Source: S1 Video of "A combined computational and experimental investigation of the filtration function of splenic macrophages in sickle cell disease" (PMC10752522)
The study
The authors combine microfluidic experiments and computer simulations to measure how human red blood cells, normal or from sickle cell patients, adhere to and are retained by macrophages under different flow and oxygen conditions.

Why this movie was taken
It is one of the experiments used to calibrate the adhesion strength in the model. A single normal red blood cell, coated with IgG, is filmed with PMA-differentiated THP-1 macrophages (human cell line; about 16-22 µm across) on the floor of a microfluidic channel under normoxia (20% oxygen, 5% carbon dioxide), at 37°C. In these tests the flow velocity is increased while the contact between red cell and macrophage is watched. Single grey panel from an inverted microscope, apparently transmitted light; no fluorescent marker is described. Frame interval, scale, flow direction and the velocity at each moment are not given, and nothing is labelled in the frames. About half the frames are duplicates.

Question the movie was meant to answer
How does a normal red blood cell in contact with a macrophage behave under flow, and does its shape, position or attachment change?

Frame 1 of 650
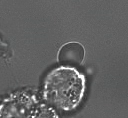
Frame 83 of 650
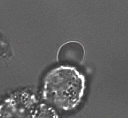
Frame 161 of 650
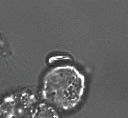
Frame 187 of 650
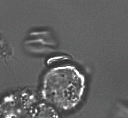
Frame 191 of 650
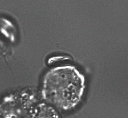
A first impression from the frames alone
The first flip turns the disc about an axis roughly parallel to the flow. The disc is face-on until about frame 93 and a thin strip by frame 112. At frame 112 the strip runs roughly along the flow direction shown later by the streak in frame 204 and the cluster in frames 186-191. Lying flat and then standing on edge with the flow direction still in its plane means that the disc turned mainly about an axis close to the flow. Simple downstream drag has little torque about that axis. Flow deflected over and around the macrophage, lift or shear near the floor, an off-centre bond patch, or zippering of the disc's face onto the macrophage could supply it. My notes credited flow torque without addressing this axis.

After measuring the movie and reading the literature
Tethered red cell turns edge-on near a macrophage
In one movie, a red blood cell stuck to a macrophage swings from flat to edge-on and briefly lies along the flow, but the change shows first on its upstream side, so it may not be one simple turn about the flow direction.

What is missing comes first: no flow tracer is visible during the flip, no speed is recorded, and no block of adhesion was filmed. The cause is untested, and the geometry comes from one flip of one cell.

A red cell bound to the upper side of a macrophage lies face-on until about frame 83, then swings edge-on by about 105. This is real: the macrophage and its neighbours move 0.3 px or less and keep their sharpness while the red cell changes.

The first reader compared the end states and inferred a turn about an axis close to the flow. The end states agree only in part. Streaks put the flow axis at about 5-14 degrees near the cell and up to 24 over the macrophage. The strip lies at 37 degrees at frame 101, 20 at 105, 12.5 at 111 and 7 at 119, then moves to about -15 degrees. Alignment is a passing state.

The frames between add to this. The bright rim fades on the right, upstream half at frames 85-89, at the top at 89-91, and on the left at 95-99. That makes one simple turn about the flow axis unlikely. It suggests that the upstream edge moved first and the disc then rolled. But the order within the right half rests on one decoded sample, the tilt-direction fit is weak (an unrelated frame gives a similar amplitude), and the lower rim is hidden. A fixed oblique axis fits about as well.

S3, with two sickle cells beside a macrophage, shows a partial tilt roughly about the line of its streaks. By eye a clump drifts slowly before, and fast streaks appear within the tilt. Yet the first change in outline precedes the first streak by a few frames, and one of the two cells changed no more than it had drifted earlier. It supports a link with flow only weakly. The companion simulation shows no such flip.

I favour flow-driven reorientation of a disc held at one side (about 55%), with adhesive zippering the main rival (about 30%) and a good candidate for the later settling along the macrophage.

The source names 'flipping' only for simulated cells and gives no axis. Adherent discoid infected cells are known to flip on endothelium, and free red cells to roll edge-on in shear. This is one more instance of familiar behaviour.

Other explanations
1) A fixed axis oblique to the flow (about 45% as geometry, compatible with either cause). For: a fixed-axis tilt also spreads out from the first edge; the first strip lies at 37 deg and the lower rim is hidden. Against: the strip keeps turning from 37 to 7 deg over frames 101-119, though some of that comes after the flip.
2) A single turn about the flow axis throughout, as first written (about 10% as geometry). For: near-alignment at 105-119. Against: right half changes 10-14 frames before left; strip at 37 deg at 101.
3) Cause: adhesive zippering or an off-centre bond patch (about 30%). For: IgG-coated cell; the strip later sits along the macrophage cap at about -15 deg, off the flow; no tracer shows flow at the flip. Against: S3 tilts similarly with the pair standing out sideways from its macrophage, near the appearance of fast streaks. Not separable here.
4) Passing cell or macrophage movement (under 10%): none seen before 119; macrophage shift 0.3 px or less.
5) Focus or codec artefact (under 2%): static features unchanged.

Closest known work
Nearest: PMC6269544 (opened by passages): adherent discoid malaria-infected red cells flip over endothelium in flow; shape decides flipping or rolling. Same: adhesion plus flow flips a disc. Differs: repeated travel on a flat cell layer.
PMC8767062 (opened by passages): free red cells go from tumbling through flip-flopping to rolling on edge as shear rises. Same: edge-on end state. Differs: free cells in viscous dextran.
PMC10752522 (source, opened): names flipping in simulation, no axis.
Left as new: only the order and orientation of one flip beside a macrophage. Seven searches of titles and abstracts found nothing closer.

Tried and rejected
Structure-tensor streak angles scattered; replaced by weighted line fits. Outline width fails at frame 95, where rim contrast crosses zero, so foreshortening could not be used. First-harmonic azimuth is unreliable (frame 73 gives amplitude 0.28) and meaningless after 97. Automatic tracking of S3 debris was captured by the macrophage, and of the S1 cluster by two objects; no speeds are claimed. S3 heights: left cell 243 to 199 px and right cell 229 to 214 px over frames 861-905, but the right cell had already gone from 245 to 229 px between 801 and 841, so its change is no bigger than its earlier drift; frames 877 and 881 are duplicates. The rim dip near frame 73 affects all sectors and recovers, so it is not counted.

